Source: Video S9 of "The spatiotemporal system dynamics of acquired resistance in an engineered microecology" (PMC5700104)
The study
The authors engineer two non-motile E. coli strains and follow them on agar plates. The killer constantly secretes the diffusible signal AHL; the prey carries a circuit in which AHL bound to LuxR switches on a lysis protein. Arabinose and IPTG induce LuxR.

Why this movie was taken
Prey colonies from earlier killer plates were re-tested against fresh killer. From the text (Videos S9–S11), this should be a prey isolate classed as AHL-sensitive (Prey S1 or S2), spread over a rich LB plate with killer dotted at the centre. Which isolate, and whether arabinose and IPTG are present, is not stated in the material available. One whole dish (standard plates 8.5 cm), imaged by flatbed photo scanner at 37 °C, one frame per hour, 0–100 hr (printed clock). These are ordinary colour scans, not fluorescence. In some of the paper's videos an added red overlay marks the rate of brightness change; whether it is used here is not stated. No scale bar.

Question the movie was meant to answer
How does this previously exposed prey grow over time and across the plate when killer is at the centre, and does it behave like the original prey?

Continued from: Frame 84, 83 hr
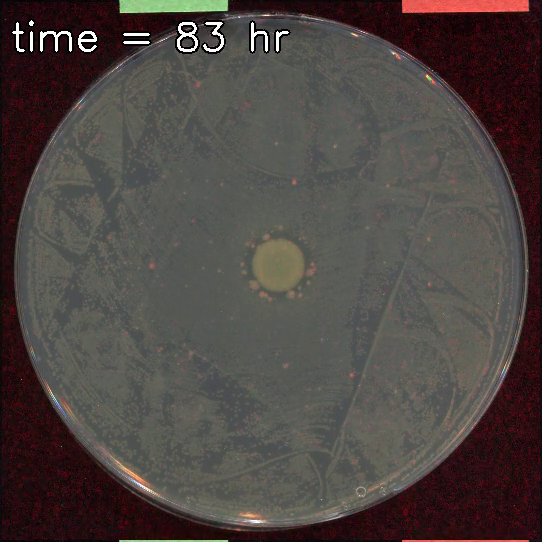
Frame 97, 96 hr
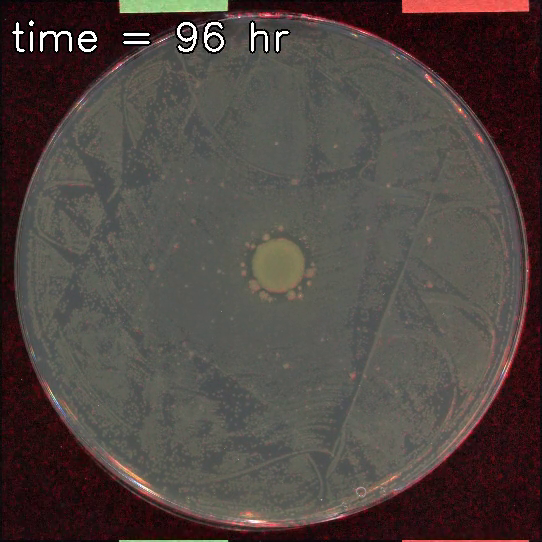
The plate is running down: most prey are changing little, and the clearest growth left is in isolated colonies. Weak activity in the lawn beyond the long streak persists to about 87 hr and is largely gone by 90 hr. The upper-right margin, the last to fail, still fades slightly and has now lost about a third of its peak brightness without recovering. Late signal along the dish wall extends past the lawn and is probably optical, not biological.

The colonies about 14 mm above and 21 mm left of the killer remain as dense points while their rate signal fades. They are probably exhausting local nutrients rather than being lysed. Colonies beside the killer thicken and merge slightly more, yet dark collar remains between them, and the killer barely widens. Patchy filling by discrete colonies fits a few escapees among sensitive prey.

Overall, this isolate appears AHL-responsive near the killer, with delayed loss and then recovery farther out. The paper's Video S4, apparently the original prey with killer, passes through a similar series, but prey spread alone (Video S5) also collapse, only later. Whether the escapees are heritably resistant needs re-testing.

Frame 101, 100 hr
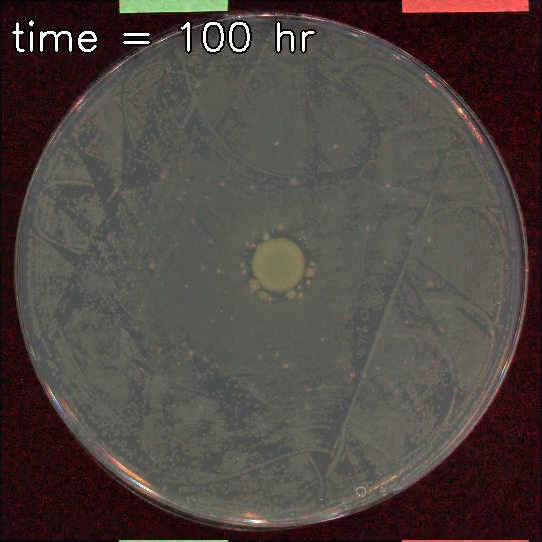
The plate has essentially run down: between 96 and 100 hr neither prey nor killer visibly changes in extent, and the lawn's last weak activity beyond the long streak fades to background. No new wave of loss crosses the recovered lawn, although AHL has probably spread through the dish by now. Its survivors may be tolerant, or too starved to make enough lysis protein; a halted lawn cannot separate the two. The upper-right margin, which dimmed last, has not recovered.

Only the isolated colonies, beside the killer and scattered in the lawn, keep a weak rate signal, and they do not measurably enlarge, so they are probably close to exhausting their local nutrients. Dark collar still separates those around the killer. Had most prey become resistant early, they should have filled this ground, so its patchy occupation still fits rare escape from a largely sensitive population. Heritable resistance remains untested.

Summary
Killer cells secrete AHL, which diffuses through the agar into prey, binds LuxR and switches on lysis. Neither strain swims, so position reflects plating, local growth and diffusing molecules. The killer appeared by 6 hr and the prey by 8–9 hr. Prey then filled most of the dish, leaving a collar of about 2–3 mm beside the killer where they grew only thinly and stalled from about 16–18 hr. Lawn growth eased gradually from about 13 hr, probably through nutrient or oxygen depletion, and persisted longest just outside the collar, until about 26 hr. From about 34–37 hr a wave of dimming crossed the established lawn, taking about a tenth of its brightness near the killer and about a fifth to a quarter farther out. It finished in the lower-right prey by 61–64 hr but went on as slow fading along the upper-right margin to about 90 hr or later. This is probably lysis. A weaker wave of brightening followed until about 90 hr, restoring much of the lawn, probably as survivors regrew; the upper-right margin did not recover. Isolated colonies arose beside the killer from about 29–30 hr and later within the lawn. By 100 hr the plate had nearly stopped changing.

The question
The movie answers this partly. It shows clearly how the prey grew: they filled most of the dish within about 14 hr, except for the collar, including ground only millimetres from the killer (14 hr). They slowed almost everywhere except just outside the collar and in sparse or marginal areas (20 hr), then underwent a delayed wave of probable loss (54 hr) and recovery (70–83 hr). The persistent collar, with colonies able to grow inside it (54 and 100 hr), favours retained AHL sensitivity over starvation. A killer dot does not always make a collar: in Video S10 prey grow right up to it, so competition with killer alone is a weaker explanation, though that plate's isolate and inducers may differ. The isolate does resemble the plate that appears to be original prey with killer (Video S4), which shows the same series: a collar, an outward wave of loss from about 40 hr, an inner ring of gain, and late colonies beside the killer. The match is qualitative, since inducer presence and isolate identity are unstated here.

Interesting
1. *Patch-bounded outer wave (from about 34 hr).* Left-margin prey dimmed before the front arrived, while some nearer prey waited and the upper-right margin faded only after about 57 hr. Prey spread alone (Video S5) also develop a loss front, off-centre and only from about 65 hr, so starvation or leaky lysis may start it and AHL may hasten it. I am confident that brightness was lost, but only moderately that AHL triggered it. Compare killer-free, AHL-null killer and lysis-null prey plates, with viable counts across the front.

2. *Second wave of gain.* It followed the first by roughly 10 hours on the left and 11–15 on the right. Lawn brightened, in places beyond its level before the collapse. Survivors probably regrow on nutrients from lysed neighbours; I am confident of the gain and moderately so of the cause. Sample viable cells before and after it, and add lysate to survivors.

3. *Late isolated colonies.* They border the killer and dot the lawn at 100 hr. They may be rare resistant mutants, though tolerant survivors or, beside the killer, displaced killer cells are possible. Similar colonies arise in the paper's induced prey plate without killer or AHL (Video S3), so escape from leaky lysis is possible too. I am sure they grew, but not of their identity. Pick them, check strain markers, re-test with AHL after growth without it, and sequence the LuxR–lysis circuit.

